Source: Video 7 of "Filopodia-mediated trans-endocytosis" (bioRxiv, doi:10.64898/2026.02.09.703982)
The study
The authors examine filopodia, thin actin-rich protrusions, at contacts between neighbouring epithelial cells, mainly in DCIS.com cells, a human breast cell line used as a model of ductal carcinoma in situ. They use live imaging and electron microscopy to ask how these protrusions interact with adjacent cells.

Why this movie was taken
To follow the filopodia tips of one cell population next to a differently labelled one. DCIS.com cells stably expressing MYO10-HMM-GFP (green; a truncated Myosin-X that concentrates at filopodia tips; printed as "MYO10-HHM") were mixed with DCIS.com cells expressing lifeact-RFP (shown in magenta; F-actin). No drug treatment is mentioned. Live imaging, by spinning disk confocal microscopy according to the matching figure. Left panel: whole field, scale bar 25 µm, with a white box. Right panel (ROI): the boxed region enlarged, scale bar 5 µm. The frame interval is not stated, and the printed clock reads 00:00 in both the first and last frames, so it cannot be used for timing.

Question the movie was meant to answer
What happens over time to the MYO10-labelled filopodia tips of one cell near neighbouring lifeact-labelled cells?

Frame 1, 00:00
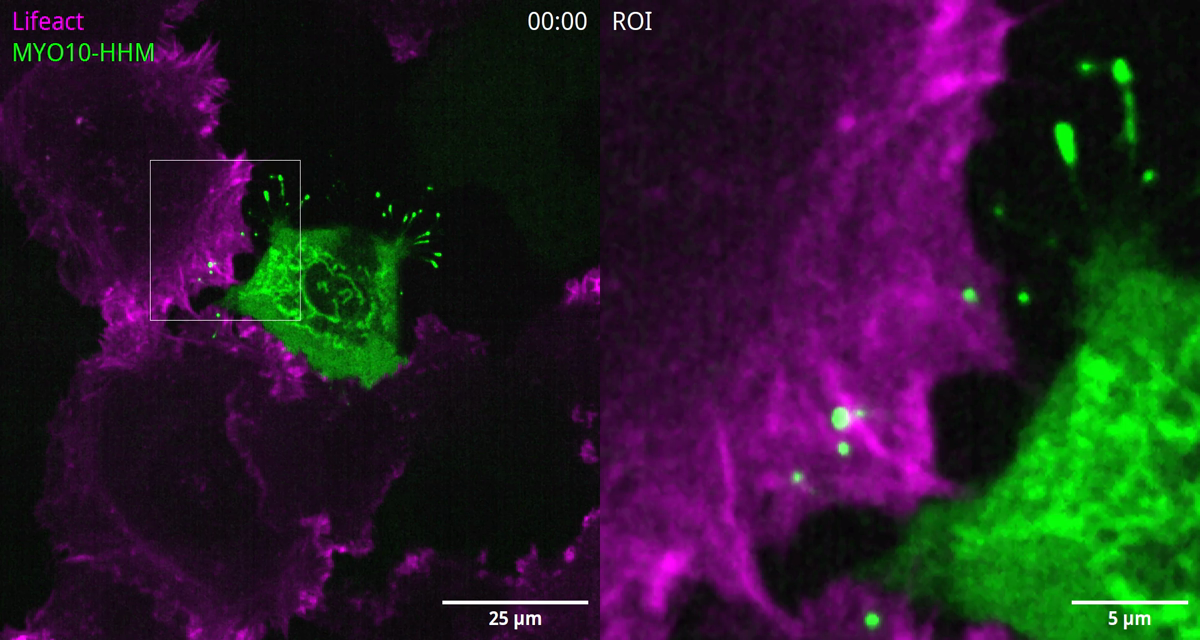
Filopodia from one MYO10-HMM-GFP cell are probing the space around it and already overlap its lifeact-RFP neighbours. Filopodia are bundles of parallel actin filaments that grow at their tips, and Myosin-X walks toward those growing ends. The truncated motor keeps this ability but lacks the cargo-binding tail, so it accumulates at tips while leaving shafts mostly unlabelled, with a large pool remaining in the cell body. Because each reporter is in a different population, a GFP spot within lifeact territory should come from the GFP cell, even when no shaft links them.

At its free margin, this cell carries elongated, comet-like tips several micrometres beyond its body, some trailing motor along the shaft. Toward the neighbour, with open gaps still between parts of the two cell edges, round GFP puncta lie over the neighbour's actin-rich margin. One large spot with smaller companions sits about 4 µm inside that margin, beside bright actin ridges, and another spot overlies the lower neighbour.

These puncta could be tips lying above or beneath the neighbour, tips pushed into folds of its membrane, or fragments already detached and perhaps engulfed. A single optical view cannot separate these. The movie tests whether tips retract, remain anchored, or part from their cell and move with the neighbour.

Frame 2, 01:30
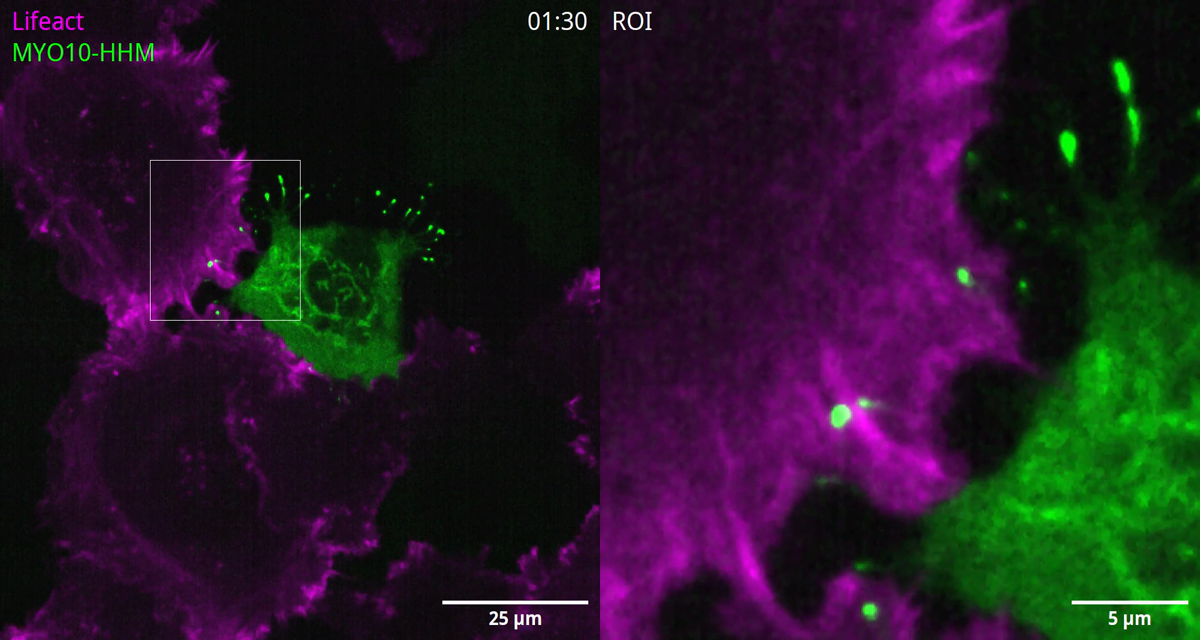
The large MYO10-HMM spot stays lodged in the neighbour's margin while actin around it reorganises, so this tip behaves as if held rather than freely sweeping. It keeps its place and one small companion, at the inner end of an actin ridge that now runs more continuously into a rounded lobe touching the GFP cell. Pulling on the tip or local protrusion by the neighbour could both align actin this way.

The companion and the spot higher on the margin now show faint tails pointing back toward the GFP cell. That favours tips still attached by shafts over fragments already released, at least for these two. The upper spot has shifted about 0.8 µm, so not every contact is fixed. Two other small companions are gone from their former positions as the gap below widens; they may have retracted, moved or left focus. At the free margin, the long tips largely persist. I see no clear detachment or engulfment.

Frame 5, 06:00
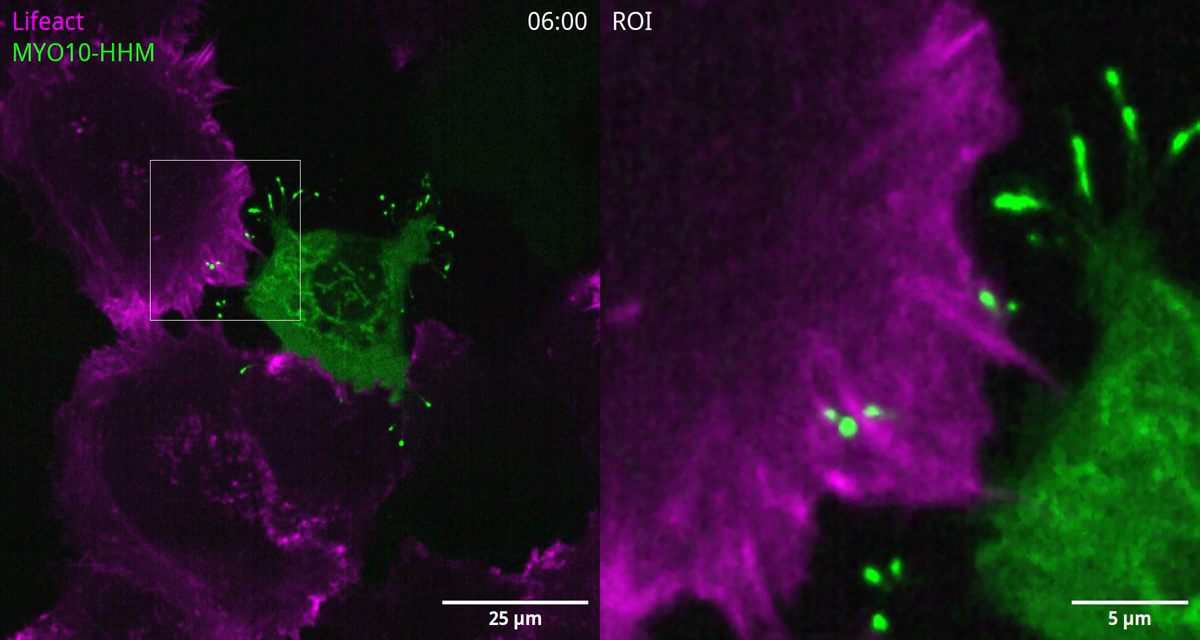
The GFP cell draws back from its neighbour while its MYO10-HMM tips stay behind, so these tips hold their positions better than the cell edge does. The cell edge beside the lower lobe recedes by roughly 2 µm, yet the large spot moves only about 0.5 µm. It elongates inward and then resolves into a large and a small punctum. This could be a motor cluster splitting, or two tips separating. The companion keeps its tail toward the GFP cell, so that tip probably remains tethered.

The upper spot slides about 1.3 µm outward to the neighbour's edge, consistent with partial withdrawal. Below, the lower neighbour's margin retreats and leaves its overlying spot in the open gap beside two others, so engulfment is unlikely for that one; substrate anchorage could explain it.

The neighbour keeps actin-rich spikes reaching toward the GFP cell, either protrusions or fibres stretched as the edges part. Elsewhere, the GFP cell remodels its filopodia, with one new elongated tip directed at the neighbour and others emerging on its lower side.

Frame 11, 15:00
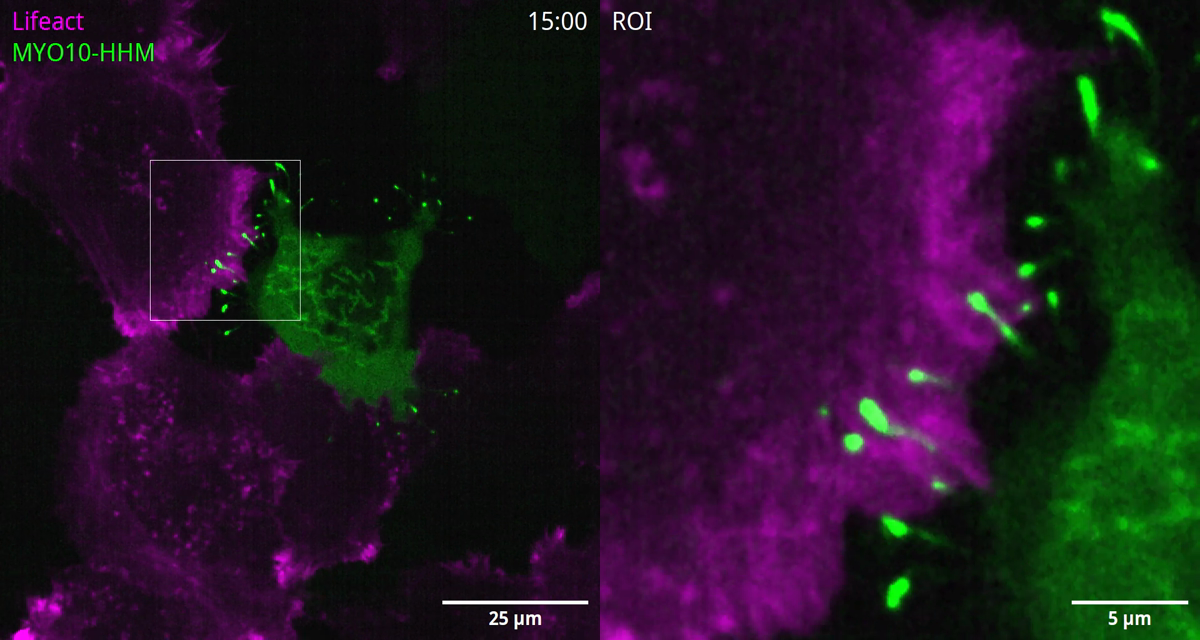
Filopodia now bridge the two cells as visible tethers, and the neighbour's edge is as dynamic as they are. From about 06:00 to 10:30 the neighbour pushes an actin-rich lobe roughly 3 µm toward the GFP cell, over or under the upper spots; by 15:00 it has partly withdrawn, leaving small tips at its edge. The upper spot moves inward, then back, so the withdrawal I inferred earlier was not sustained.

The deeper companion barely moves, but from 12:00 it brightens and develops a tail of about 3 µm toward the GFP cell, beside a neighbour actin ridge. The upper spot gains a similar tail. Motor trailing along a shaft, perhaps pulled taut into the focal plane, would explain this and supports continued attachment. The original large spot stays round and tailless, so its connection remains unresolved.

Meanwhile the free-margin fan breaks up, one filopodium bends toward the neighbour, and new tips appear along the contact. Membrane folding around tips is possible, but overlap cannot prove it.

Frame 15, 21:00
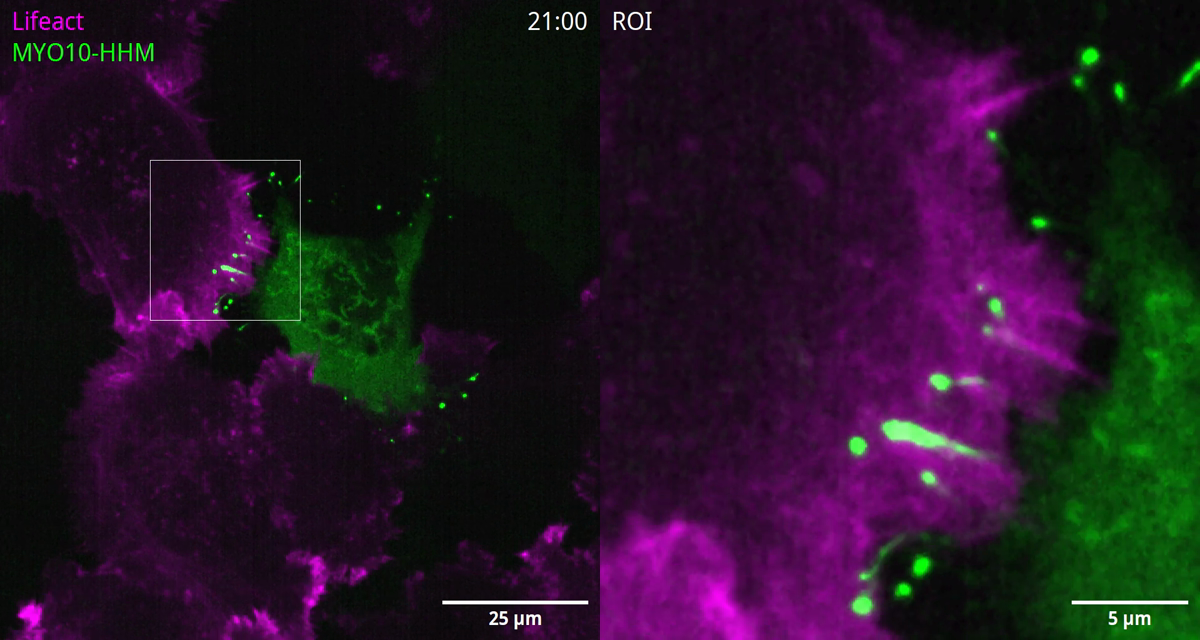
The neighbour advances over MYO10-HMM tips that mostly stay put, so at least this overlap forms by the lobe covering the tips' position, above or below them, rather than by filopodia growing inward. By 16:30 the upper tip has slid about 1.7 µm out toward its own cell and lies exposed at a margin that barely moved; the neighbour's edge then moves about 3 µm toward the GFP cell, fastest before 19:30, while that tip shifts little.

The advancing lobe develops actin spikes in line with the filopodia. By 21:00 the upper tip's long tail has gone, leaving separate puncta and a lifeact ridge along much the same track. The shaft may have lost motor, left focus or broken; the neighbour's actin may be following it as a guide.

Deeper, a second tailed tip appears at 18:00 beside the large one, and they become a streak several micrometres long, probably aligned or overlapping filopodia. The round spot remains fixed. The small tailless punctum that split from it, steady until about 18:00, jumps roughly 1 µm deeper by 19:30 and is only a blur further in at 21:00. It may be a fragment starting to be carried inward, although loss of focus limits this. Pocketing of tips now looks more plausible, but enclosure is unproven.

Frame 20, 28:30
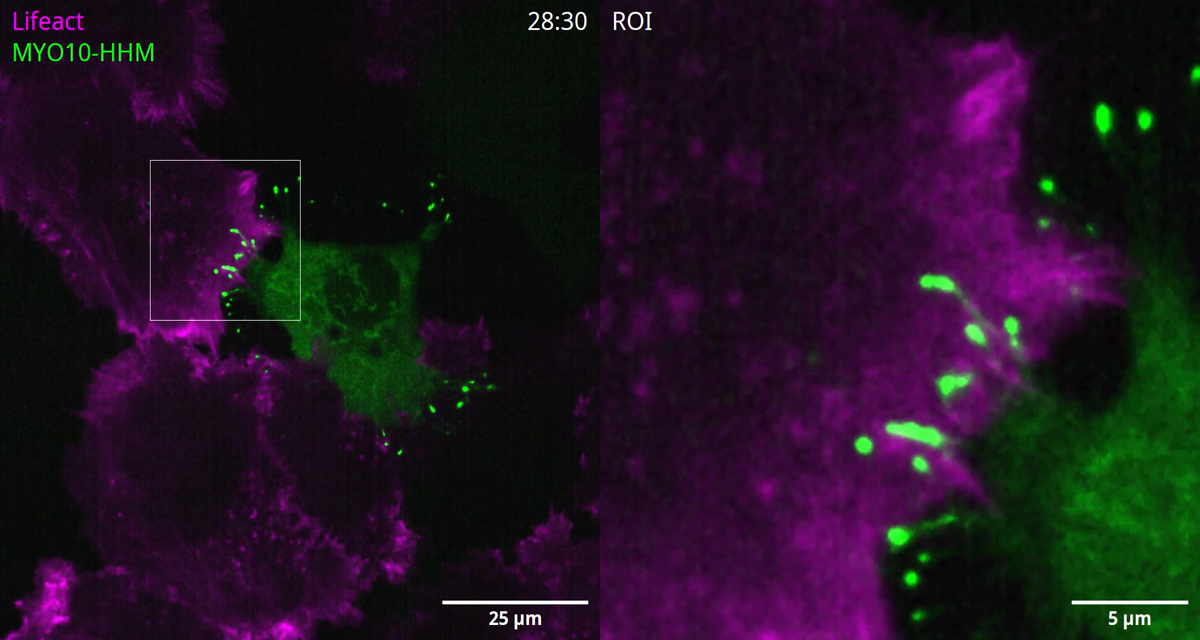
Both cells now build the contact: the MYO10-HMM cell advances on its stationary tips while at least one filopodium pushes further across the neighbour. The uppermost tip creeps about 2 µm inward after 22:30, then shows a shaft running several micrometres back to where the two cells meet. Tip growth would explain this, although the neighbour's rearward actin flow could also drag it. The earlier overlap came mainly from the neighbour's advance; this one does not.

From about 25:30 the GFP cell edge moves roughly 2–3 µm toward the neighbour, whose margin mostly gives way, while a gap widens just above. The round spot barely moves, and the nearby streak divides into two tips at 25:30 before merging again, which supports overlapping filopodia. Returning tails, converging on the GFP cell, weaken the idea that those shafts had broken. Lifeact ridges still run alongside them, so the neighbour's actin probably aligns with or pulls against the filopodia.

One small punctum behaves differently. The tailless one that had begun to move is sharp again at 22:30, about 3 µm deeper than where it had rested and with no shaft, then dims and wanders about 1 µm partly back. This is the first candidate for a released tip fragment; such to-and-fro motion suits a vesicle better than steady actin flow, but its path crosses a blurred frame.

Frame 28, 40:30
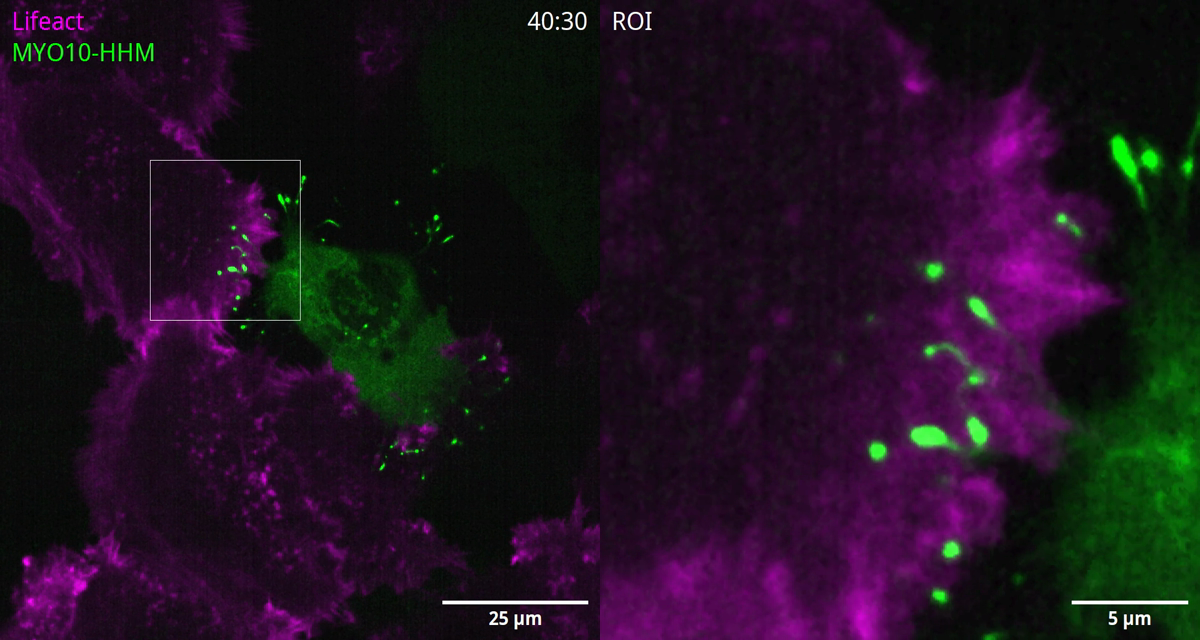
The neighbour now takes over the contact: its margin spreads as the MYO10-HMM cell withdraws about 3 µm, leaving filopodia stretched and buckled within lifeact territory. After 36:00 the neighbour also fills much of the lower gap, so tips there become overlapped, and its upper lobe covers tips that had stood outside it. As before, overlap comes mainly from the neighbour's movement.

From 33:00, labelled filopodia in the middle of the contact bend into arcs and beads; compression or sideways pulling by the neighbour's actin could explain this. On the uppermost filopodium, two puncta about 1.2 µm apart at 39:00, with a tail behind them, are about 2.5 µm apart by 40:30: the outer one stays put, round and tailless, while the tailed one slides toward the GFP cell. This is a second, brighter candidate for a released tip, but two overlapping filopodia, one retracting, or a shaft losing motor would look similar. The older round spot barely moves, still without a visible shaft. Well inside the neighbour, one or two dim MYO10-HMM puncta come and go, without matching lifeact spots, as expected if small fragments had already been carried in and were moving through the focal plane.

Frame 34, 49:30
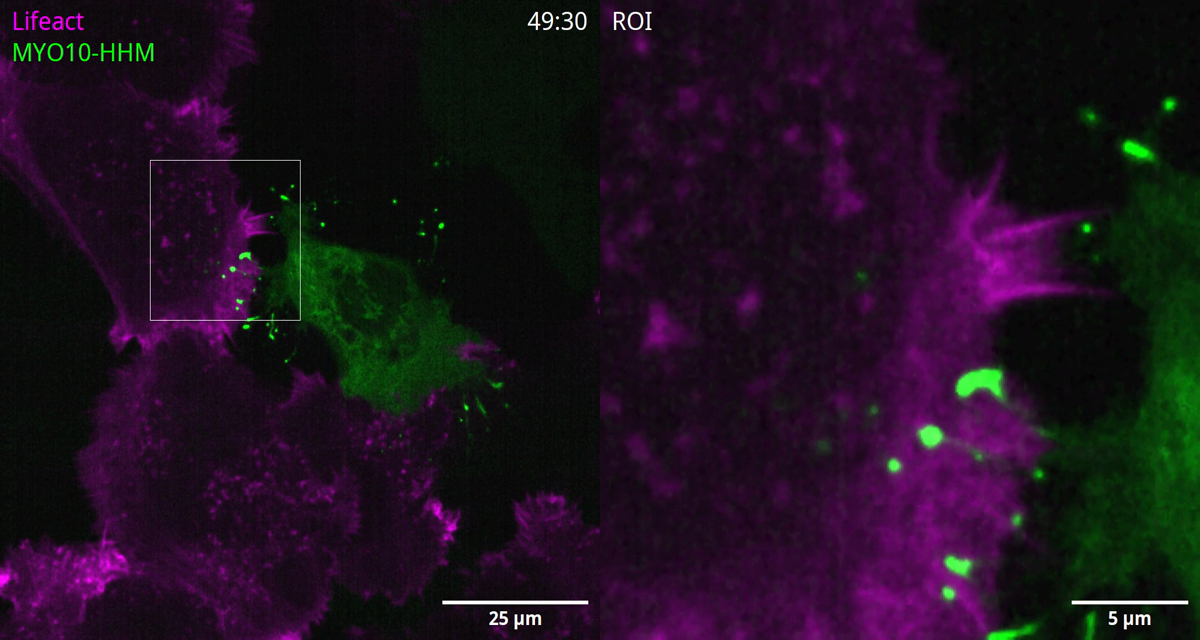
The neighbour probably carries pieces of MYO10-HMM filopodia inward, which strengthens the case for release. The round punctum that separated from its partner by 40:30 drifts roughly 3 µm deeper under or within lifeact territory, away from its parent cell, dimming and briefly sharpening at 48:00, while the partner stays near the margin. No shaft is visible to either side. Uptake into a vesicle, or rearward actin flow dragging a detached tip, would explain this.

The older round spot also leaves its long-held place. At 45:00 three puncta stand where it had been alone; by 46:30 its site is empty, two dimmer puncta lie deeper, and one bright round spot sits about 1 µm nearer the margin. That bright one probably slid in from the lower margin, where a similar tip vanished as it arrived about 4 µm away within 3 minutes, although splitting of the older spot is possible. Focus loss blurs these identities, and enclosure is still unproven.

Other tips remain tethered. The large cluster nearby holds position, with a thin shaft still running toward the GFP cell. Just above it, filopodia curl into hooks by 48:00 and a thick arc by 49:30, probably buckling or being pulled back.

Meanwhile the neighbour's upper margin retreats by up to about 5 µm, and the small tip once covered by that lobe now sits outside it. Overlap alone therefore did not commit a tip to capture.

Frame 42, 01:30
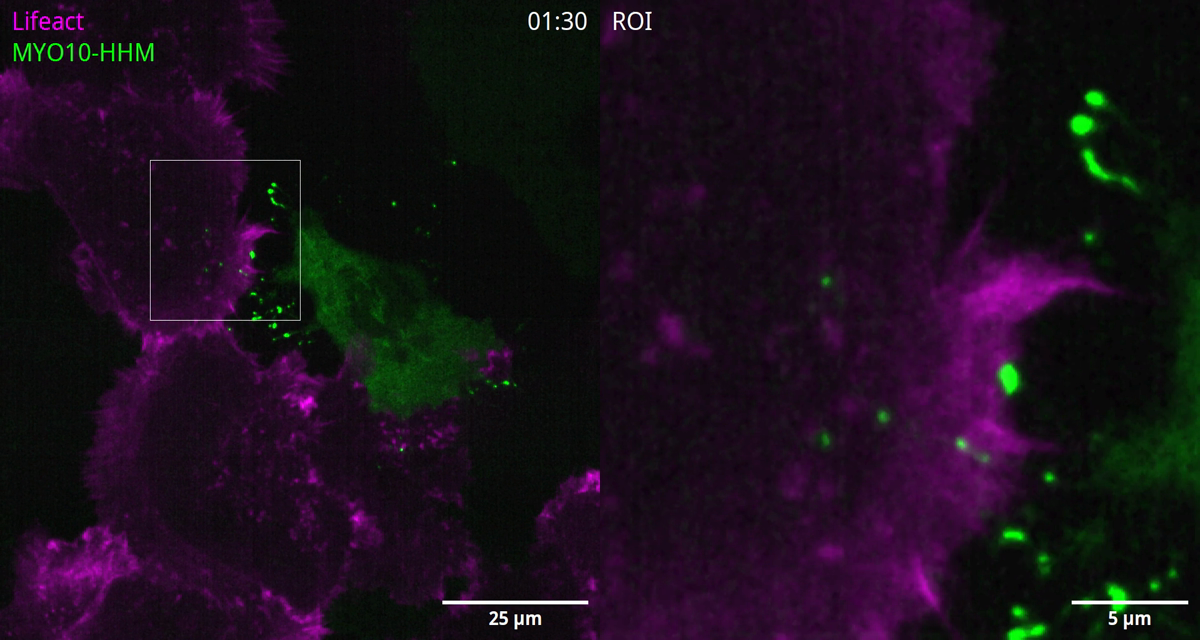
The two cells pull apart, and two MYO10-HMM tips probably break from their filopodia and travel inward with the neighbour; the clock has passed one hour, so 12 minutes elapsed. The clearest is the large tip that still had a shaft at 55:30. It holds position until 57:00, then shrinks, dims and moves about 2.5 µm deeper, while a streak of its shaft stays near the margin, over 3 µm behind. The round spot beside it drifts inward first, by about 3 µm in all; it is only faint at 60:00 but visible again at the end. The punctum released earlier from the uppermost filopodium is also nearly 3 µm deeper by 60:00, still without a shaft.

After 57:00 the neighbour's lower margin retracts by several micrometres and the GFP cell also recedes, so tension could snap the shafts. Capture by the neighbour's membrane followed by uptake fits best, but actin flow dragging tips outside it, or motor lost from an intact shaft, remain possible. Lower tips, stretched on a long shaft at 57:00, are instead left in the gap, and the large upper tip sits at the retreating edge, so not every contacting tip has moved in.

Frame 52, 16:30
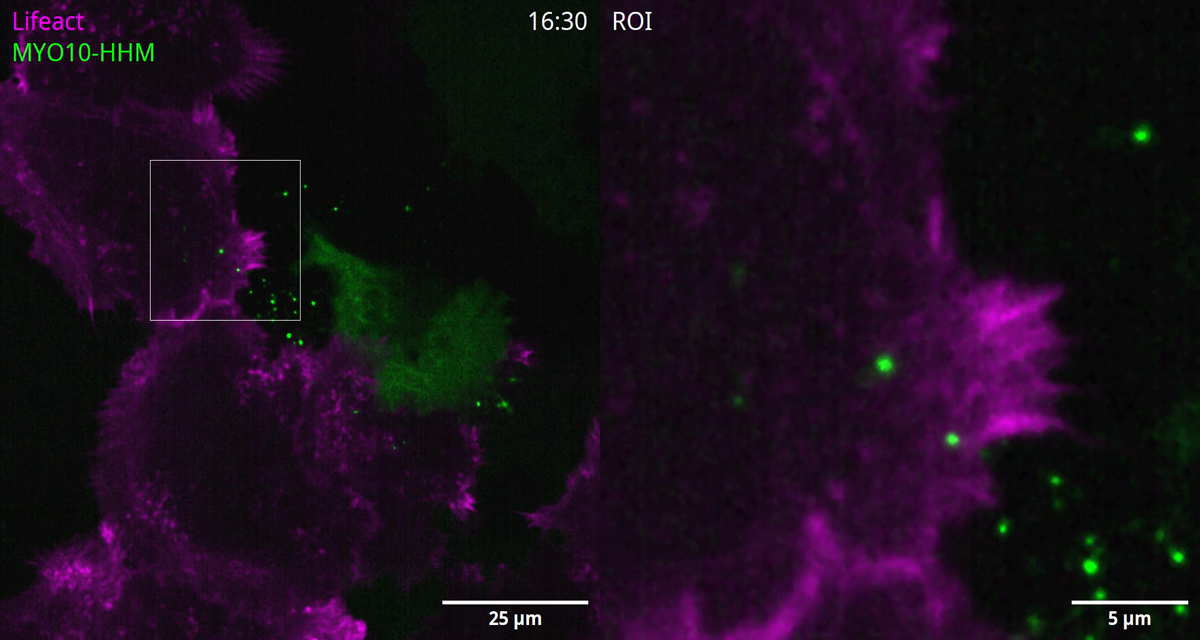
The neighbour carries in the large MYO10-HMM tip that sat at its edge, the strongest evidence yet for capture. The tip stays put until about 06:00, dimming and blurring. It then moves inward at about 0.6 µm/min until 13:30, pauses, and is compact and bright by 16:30, roughly 4.7 µm deeper with no visible shaft. The blur suggests it left the focal plane and returned, so my link rests on its continuous path.

Meanwhile, the neighbour's actin-spiked lobe spreads toward the GFP cell, so edge retreat cannot explain the tip's inward path. Engulfment and vesicle transport fit well, but actin flow could also drag a surface-bound tip. At least two dimmer puncta, probably those carried in earlier, flicker in and out of focus several micrometres further inside, still moving deeper; their movement and dimming match those of the large tip, but I cannot follow each identity throughout.

The streak left behind near the margin draws up into a second round tip with a short remnant at 06:00, and stays at the base of an actin spike: losing its shaft does not by itself send a tip inward. As the GFP cell withdraws, its upper filopodia are largely lost, and mostly round tips remain in the gap, probably held on the substrate.

